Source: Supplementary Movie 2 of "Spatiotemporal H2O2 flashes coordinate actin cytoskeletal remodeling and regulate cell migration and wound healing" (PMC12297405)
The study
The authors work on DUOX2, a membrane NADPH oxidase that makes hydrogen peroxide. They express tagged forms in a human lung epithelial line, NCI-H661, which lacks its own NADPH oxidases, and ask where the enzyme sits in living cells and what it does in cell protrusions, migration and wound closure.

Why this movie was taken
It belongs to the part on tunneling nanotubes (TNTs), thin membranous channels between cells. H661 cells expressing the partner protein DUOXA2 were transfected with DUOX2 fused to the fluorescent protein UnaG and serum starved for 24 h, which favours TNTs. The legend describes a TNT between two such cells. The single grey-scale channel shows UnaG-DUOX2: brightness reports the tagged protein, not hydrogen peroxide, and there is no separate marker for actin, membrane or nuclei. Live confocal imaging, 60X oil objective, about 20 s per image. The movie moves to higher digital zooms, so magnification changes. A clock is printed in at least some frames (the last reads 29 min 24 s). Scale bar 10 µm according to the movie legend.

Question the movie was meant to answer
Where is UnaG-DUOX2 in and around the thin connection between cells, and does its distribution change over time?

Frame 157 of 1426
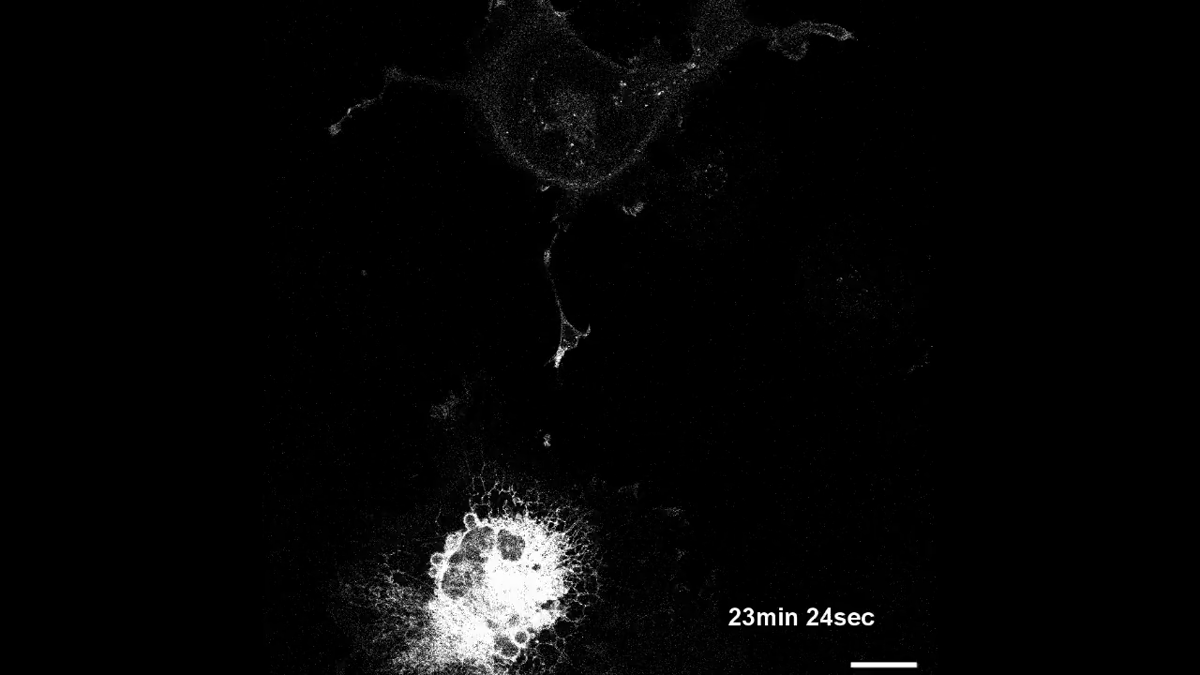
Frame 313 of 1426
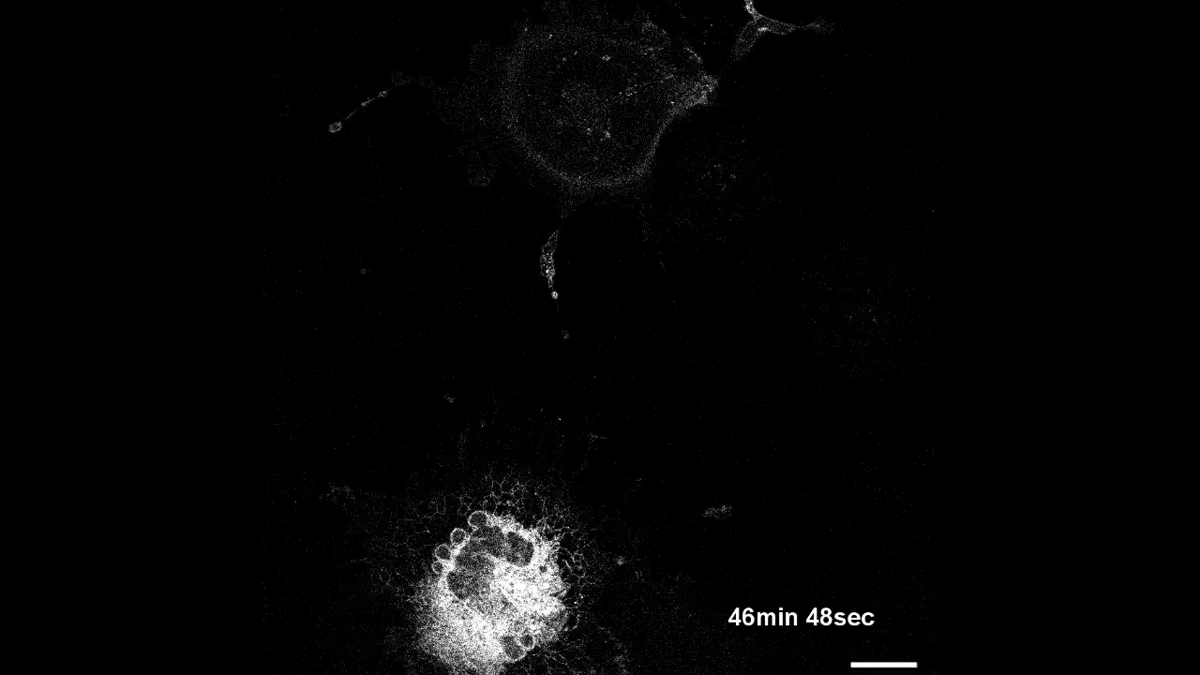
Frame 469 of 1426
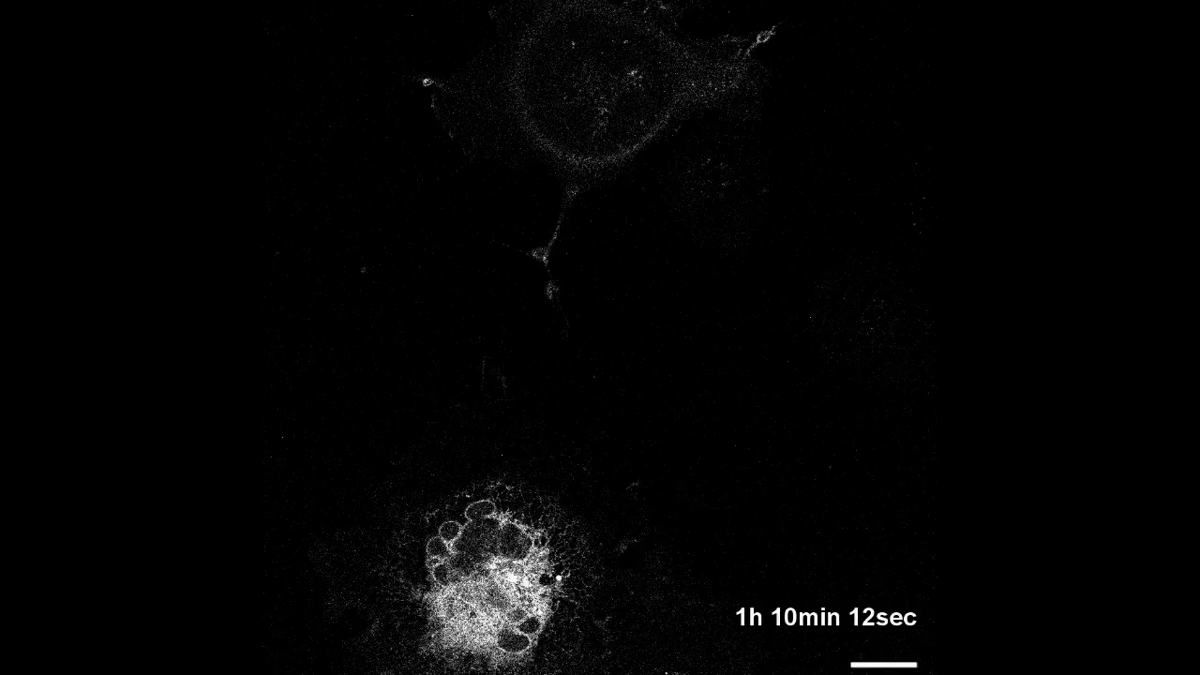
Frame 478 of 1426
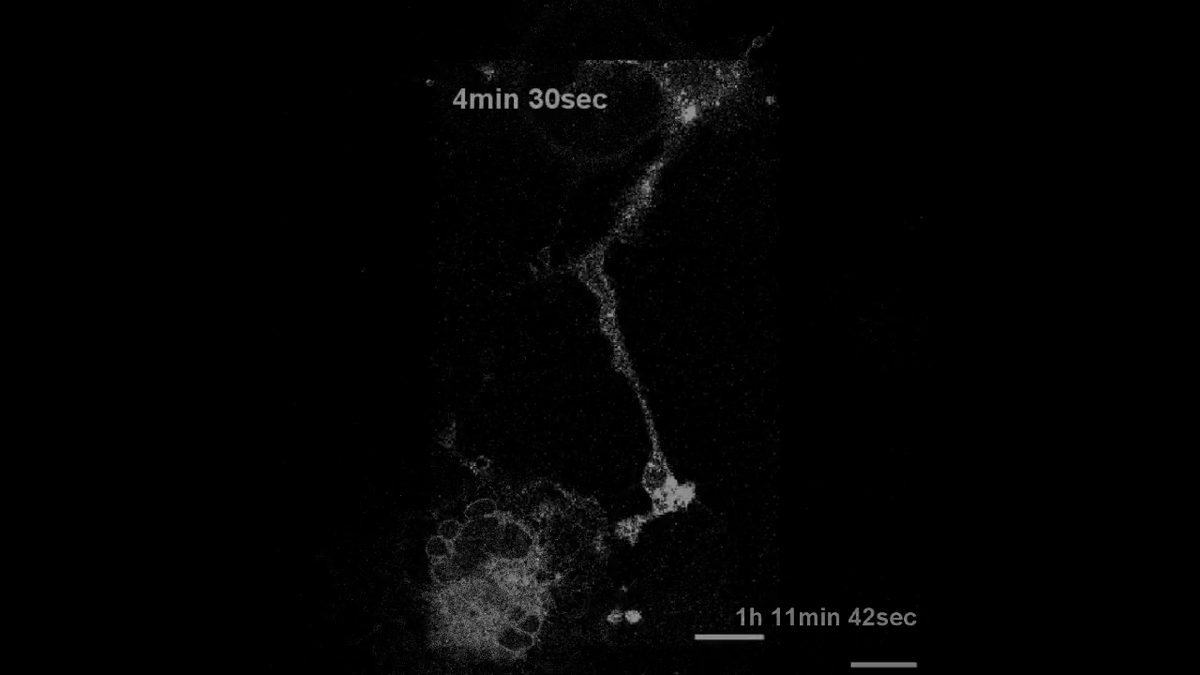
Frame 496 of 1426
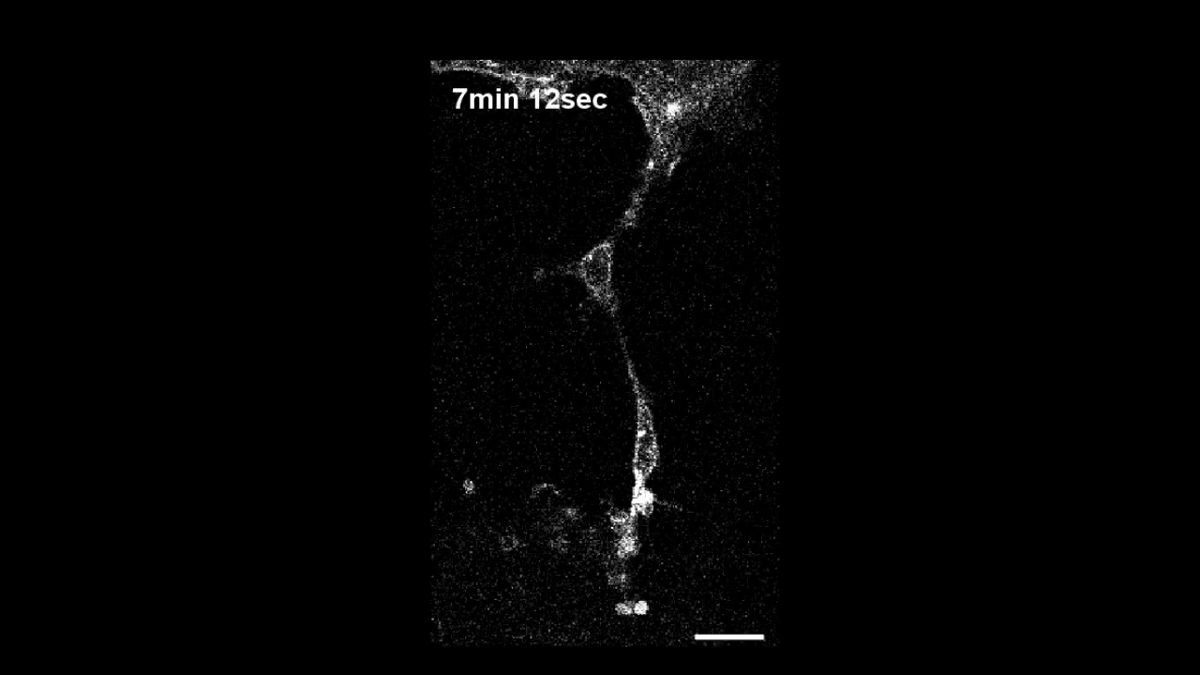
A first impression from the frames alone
A stationary strip near the lower cell's margin seems to turn into two small rimmed bodies. Seen: a short linear UnaG-DUOX2 strip stays at one place from about 43 to 58 min (frames 285, 313, 321, 356) while the faint lamella changes around it. It becomes uneven at frame 392, and two small ring-like spots lie at almost the same place at frame 427 (1 h 4 min). No note describes it. Inference: an edge or retraction fibre stranded on the substrate may pearl into vesicle-like bodies. This would be a way for the lower cell itself to make paired DUOX2-positive bodies, so the pair seen near the process tip need not come from the upper cell.

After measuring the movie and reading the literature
A cell-edge remnant splits, rejoins and leaves
In one event, a small piece of DUOX2-bearing membrane left on the glass by a cell's moving edge divided into two round bodies for about five minutes, rejoined into one, and then probably moved back towards the cell, so forming beads did not mean releasing free particles.

What cannot be tested comes first. This movie has one DUOX2 channel in one plane, with no membrane, actin, adhesion or tetraspanin marker. Mechanism is therefore inference, and everything below is one event in one cell.

The first reader saw a stationary DUOX2-positive strip near the lower cell become two small bodies. The pixels confirm this and add a later half that changes its meaning.

The strip has a visible origin. Its site is empty until a ruffle-like piece of the lower cell's edge arrives at frame 262, spreads and is left behind. Averaging shows a faint thread from its inner end to the lamella, so it was probably not free at that stage.

Between frames 379 and 400 the inner end moves 1.5 µm towards the cell, the outer end stays, and the middle fades to nothing. Two bodies then sit about 3 µm apart for some five minutes. Signal falls only 7% across the split, so the strip became the bodies. It had, however, already lost 23% before the split.

At frame 433, in one 18 s step, the inner body springs outward and the two are one strip again. This rounds into a single rimmed body. After a further 36 s the site is empty and a body of similar size, roundness and brightness lies 7.4 µm nearer the cell, later moving further in. Identity is inferred. Twelve other compact signals appear from nothing in 157 kept frames, two of them as round, and a fainter second object appears in the same frame.

The best reading is reversible pearling of a stretched, adhered remnant, then loss of anchorage and withdrawal. No neck between the two bodies was detected, so fission and refusion remains possible, as does an arch crossing the focal plane.

The first reader's interpretation is half right. This cell did form paired DUOX2-positive bodies from its own edge, but the pair was transient. It cannot assign an origin to the pair near the upper process tip, present from frame 1.

The parts of the paper read, with Fig. 2 and Supplementary Fig. 2, do not mention this event. Swellings on retraction fibres that merge or shrink back, and tension-driven pearling, are published (PMC9950420, PMC11900186). What is left as new is a single DUOX2-bearing example with splitting, rejoining and probable retrieval; none of three other movies repeated it.

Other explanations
1. True fission into two free vesicles that later fused (12%). For: gap dark for about 5 min, no neck detected. Against: both keep position and rejoin within 18 s into an elongated strip.
2. Arch or ridge crossing the focal plane, its feet seen as two spots (13%). For: single plane, fast reversibility, signal losses before and after. Against: only -7% across the split, the left end moves 1.5 µm outward, and the reference cell shows no focus change.
3. The rejoined body detached or left focus and an unrelated body appeared at 454 (about 15% for this last step alone). For: 36 s gap, 12 other de novo signals, second object. Against: a check shape and dark landing site.
4. Moving lamella edge (4%). Against: isolated and stationary for over ten minutes. The lamella does re-extend close to it at 397-451 and may affect rejoining.
5. Strip replaced by unrelated spots (under 2%): continuous necking at 385-397.
6. Noise, duplicate or splice (under 1%): checks.

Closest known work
Nearest: PMC9950420 (opened). Swellings on retraction fibres form, small puncta move along the fibre and coalesce, and some swellings shrink back unless tetraspanin 4 stabilises them; raised tension pearls membrane tubes. Same: reversible, merging bulges on retracting membrane. Differs: NRK/MGC803 cells and vesicle-derived tubes, no DUOX2, and no withdrawal of a merged bulge to its parent in the passages read. Left as new: one DUOX2-bearing example with splitting, rejoining and probable retrieval in order.
PMC11900186 (opened at keywords): tension-driven bulges on tubules are unstable, move and merge. It cites Heinrich 2014, 'Reversible membrane pearling in live cells upon destruction of the actin cortex', which I did not find or open.
PMC11081009 (opened at keywords): retraction fibres are left by retracting lamellipodia.
PMC6750930 (opening of abstract only): macrophage lamellipodia leave about 30 nm particles; far smaller and shed.
A DUOX2 with migrasome or extracellular vesicle search gave no matching report.

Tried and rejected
Neck between the bodies: none above control, gap below background, so not decisive. The same kind of line measurement does find the strip-to-lamella thread. Conservation of signal over the whole sequence: rejected, 23% lost before the split and 18% after rejoining. Chance appearance of the final body: 12 other de novo signals in 157 kept frames, 2 of them as round, so unlikely but not excluded. Split in Movie 4's stranded strips: none in sampled frames. Birth of the early pair near the upper process: already there in frame 1. Frame duplication and focus change: not supported. Literature search for retrieval of merged bulges by the parent: no direct match in titles and openings.

